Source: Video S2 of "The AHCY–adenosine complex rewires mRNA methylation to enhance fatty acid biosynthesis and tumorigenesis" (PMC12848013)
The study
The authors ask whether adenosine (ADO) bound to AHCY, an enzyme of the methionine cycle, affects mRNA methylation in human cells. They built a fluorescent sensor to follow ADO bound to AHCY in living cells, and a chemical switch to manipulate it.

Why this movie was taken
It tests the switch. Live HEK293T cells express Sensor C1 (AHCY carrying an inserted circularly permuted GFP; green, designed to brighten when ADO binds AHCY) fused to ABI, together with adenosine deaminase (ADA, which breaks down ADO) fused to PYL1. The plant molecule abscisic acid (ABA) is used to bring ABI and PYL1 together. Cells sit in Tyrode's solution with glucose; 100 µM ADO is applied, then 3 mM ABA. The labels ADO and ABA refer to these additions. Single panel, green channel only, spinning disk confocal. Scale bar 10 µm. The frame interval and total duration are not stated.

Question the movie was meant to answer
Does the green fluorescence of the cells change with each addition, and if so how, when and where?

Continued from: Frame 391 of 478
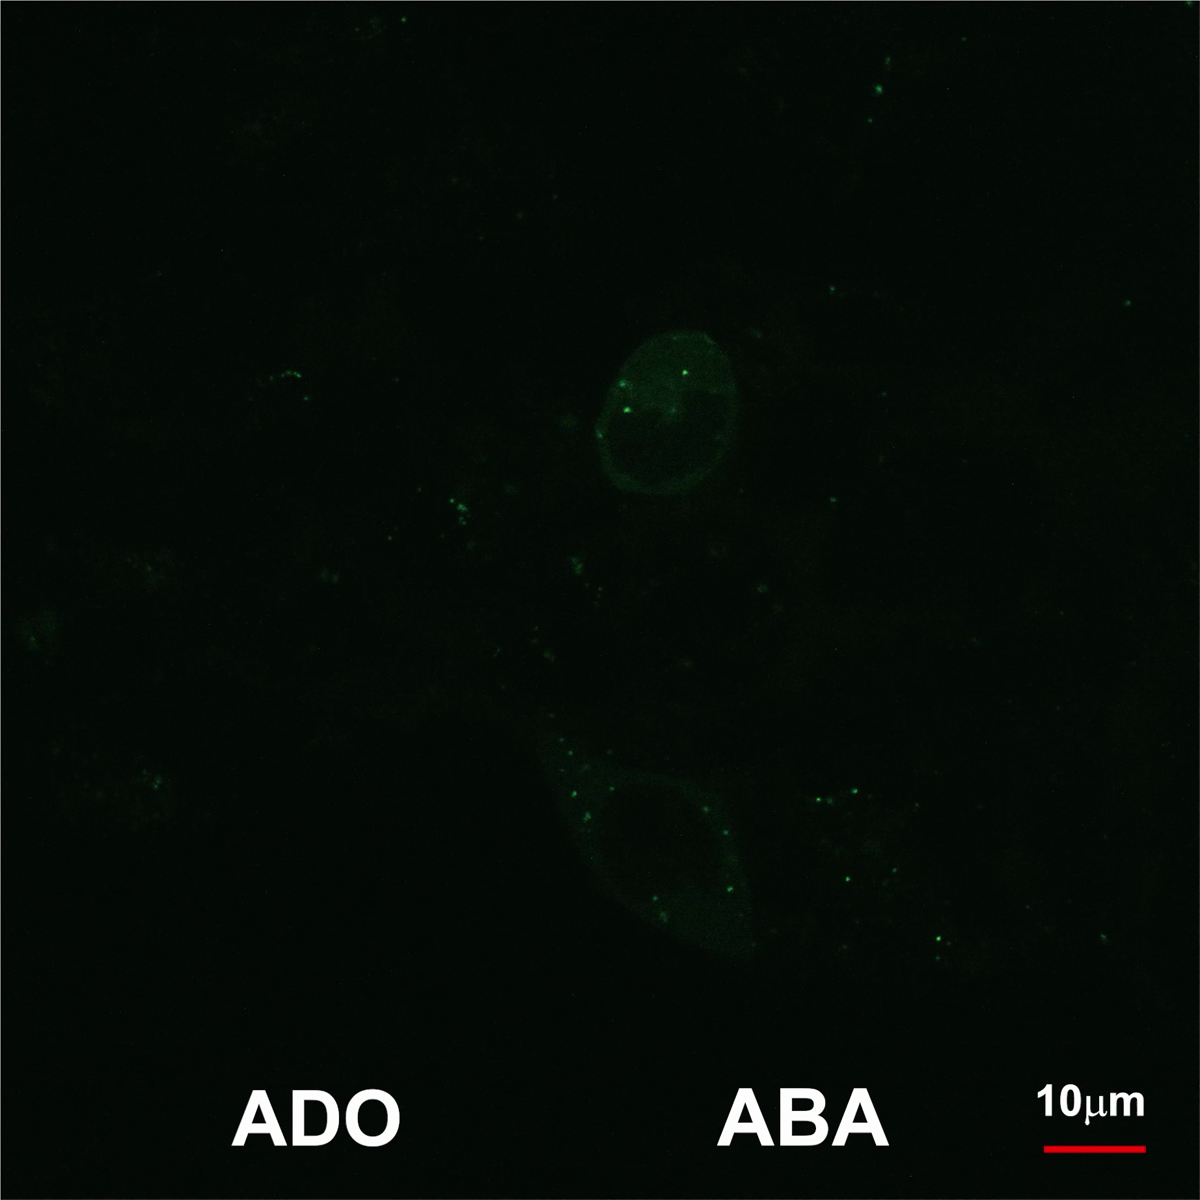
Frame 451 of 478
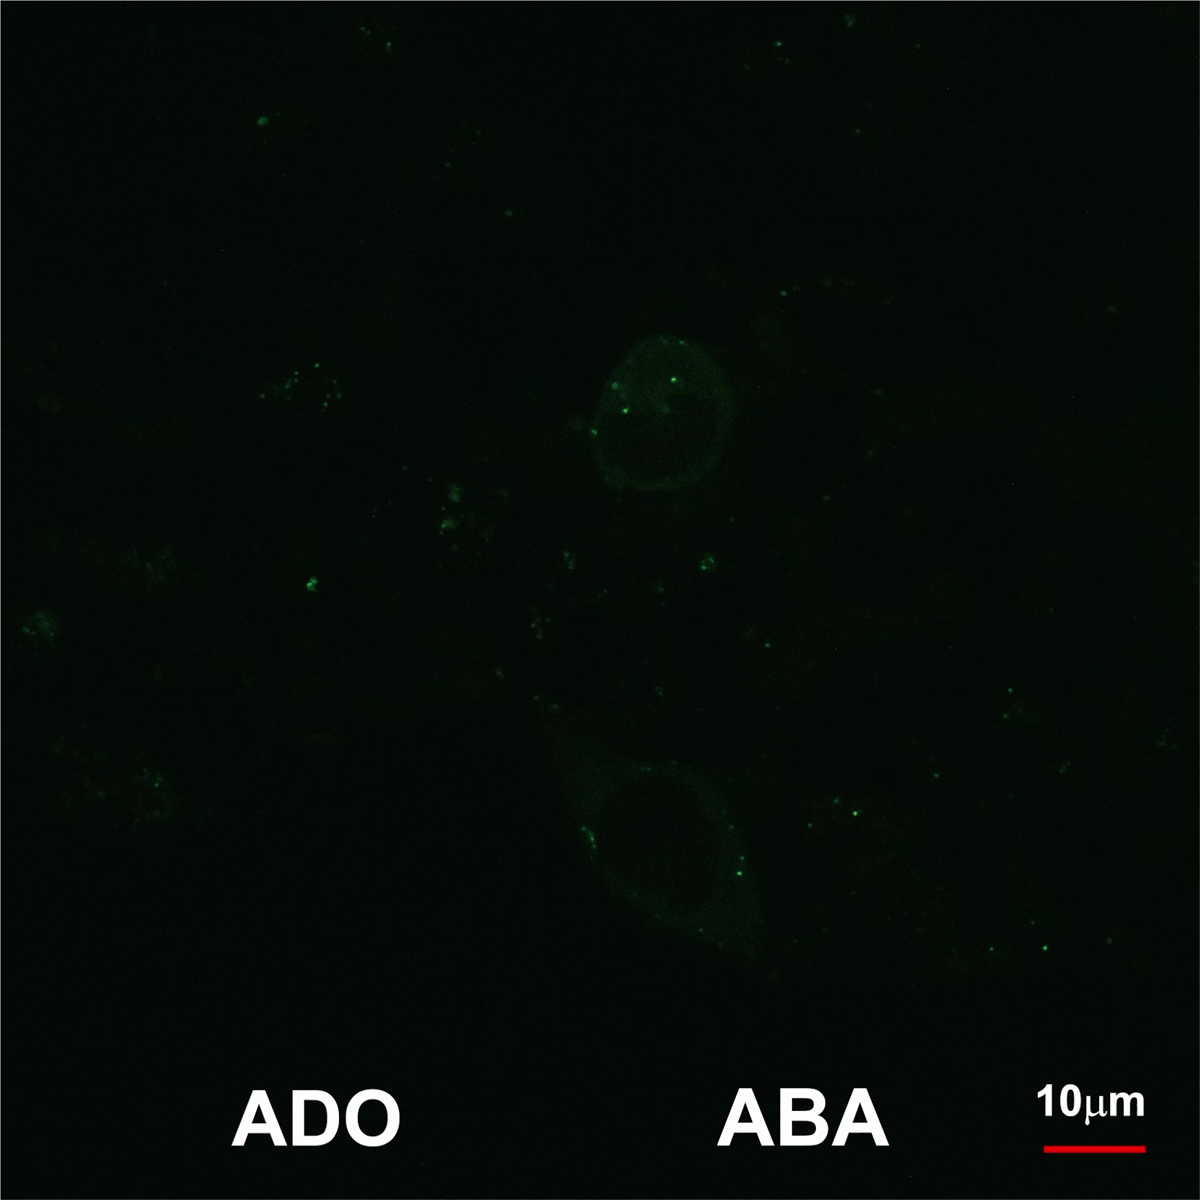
Sensor C1 fades again in the rounder HEK293T cell, so the apparent balance did not last. Its cytosol loses about a third of its remaining signal in small successive steps, with the rim fading too, and is now about a third of its pre-ADO level. The spindle-shaped cell loses only about a tenth and stays close to its own resting level. Docked ADA returning the sensor to its ADO-free state explains the spindle-shaped cell well. In the rounder cell it would also require that AHCY carried much endogenous ADO at rest and was now giving up the last of it. Loss of sensor, cell-specific acidification or a change in shape or focus could do the same. Bleaching under shared illumination should affect both cells more alike, so it is unlikely to explain the whole difference.

The rounder cell's puncta largely keep their places while its cytosol fades, whereas the spindle-shaped cell's leave the tapered end and gather beside the probable nucleus. Clusters between the cells also line up and disperse, as mobile vesicles might, without a matching cytosolic change.

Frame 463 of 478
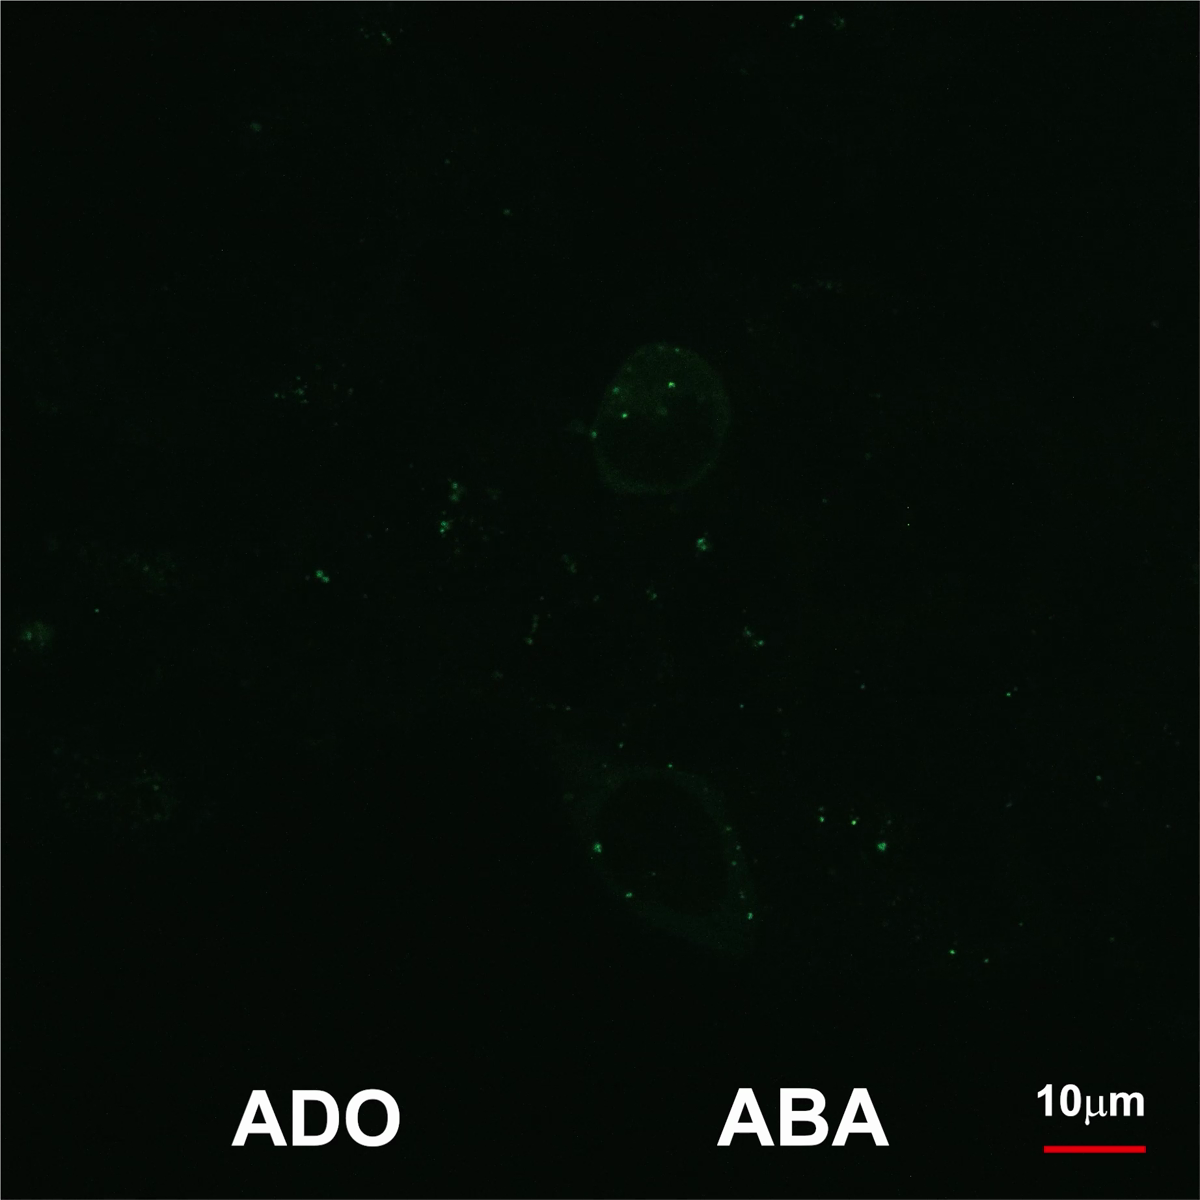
Sensor C1 holds its low state in the rounder HEK293T cell, with no clear further loss from the cytosol or rim, and the spindle-shaped cell's diffuse signal is also unchanged. This pause fits docked ADA keeping AHCY mostly free of ADO while the bath still supplies it, but the interval is too short to show that the slow fading has ended. Neither cell regains fluorescence, so there is no sign here of ADO outrunning the recruited enzyme. Without an ADA-free control, acidification by ABA remains an alternative.

The puncta behave independently of the sensor. The rounder cell's four brightest barely move, while those in the spindle-shaped cell spread along its margin, with one compact spot beside the probable nucleus, and clusters between the cells regroup in different directions. A sideways shift of the whole field would move them all together, so local vesicle traffic is likelier, though some may be crossing the focal plane.

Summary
AHCY reversibly splits S-adenosylhomocysteine, and Sensor C1 makes its ADO-bound state visible through cpGFP. ABA should join PYL1 to ABI, placing ADA beside the sensor to deaminate ADO. Times are frame numbers because no interval or clock is given; each recorded image is held for 16 frames, and a single baseline image fills frames 1 to 62. The ADO label appears at frame 49, over that held image. At frame 63 both HEK293T cells are brighter in their cytosol, about 1.7-fold in the rounder cell and 1.5-fold in the dimmer spindle-shaped one. Both stay raised through frame 151, though the rounder cell sags by about 15%. ABA is labelled at frame 159, yet the signal holds in both cells over the images at 159, 175 and 191. At frame 207 the rounder cell loses about 40% and the spindle-shaped cell about a quarter, and smaller steps follow until about frame 255. The spindle-shaped cell then stays close to its starting level. The rounder cell falls below its starting level already at frame 207, fades again after frame 391, and ends at about a third of it. This fits recruited ADA unloading AHCY, but recruitment itself was never visible. Puncta rearranged independently of the cytosol, probably as vesicles.

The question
The fluorescence changes with both additions, in both cells and throughout the cytosol. It rises by the first image after ADO (frames 62 to 63), stays raised (63 to 206), and falls after ABA with a delay of three recorded images (206 to 207), mostly complete by frame 255. The spindle-shaped cell is faint but gives the cleaner result, rising and returning near rest. ADO loading and ADA-driven unloading are the simplest reading. Acidification by 3 mM ABA and the evident focus or shape changes could contribute to the fall; cpGFP sensors as a class respond to acidity (PMC6747460). Bleaching alone would not give a delayed, abrupt drop. In another of this study's movies with only ADO labelled, the raised signal stays level to the end, but neither it nor the other ADO and ABA movie is identified as an ADA-free control. The movie therefore only partly tests the switch.

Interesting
The rounder cell ends far below its start, while the spindle-shaped cell ends only about a tenth below its own (frames 1 and 463). The rounder cell's AHCY may have carried endogenous ADO at rest, which ADA then removed. I have low confidence, since acidification, sensor loss, shape and focus could also differ between cells. ABA without added ADO, catalytically dead ADA, a pH-matched control and a reference fluorophore would test this.

Sensor is sparser in the spindle-shaped cell's dark oval and in the rounder cell's lobed compartment, which shows a nucleolus-like spot by frame 121; both are probably nuclei. Endogenous AHCY is recruited to chromatin during replication and transcription (PMC8044520), so the large fusion may report mainly cytosolic ADO. Both compartments still carry about a third of the cytosolic signal, which may be out-of-focus light or some nuclear sensor. A nuclear dye and a nuclear-targeted sensor would test it.

After ABA, the rounder cell's outline shrinks and simplifies, the spindle-shaped cell's taper fades, its probable nucleus fills more of the section (roughly 65 to over 100 µm²), and puncta become more conspicuous between the cells (frames 191 to 463). This could mean stress, cell rounding or nuclear swelling, or autofluorescent vesicles in unlabelled neighbours. I have low confidence because focal drift could do much of it. Z-stacks with membrane and lysosome dyes, plus ABA on untransfected cells, would help.

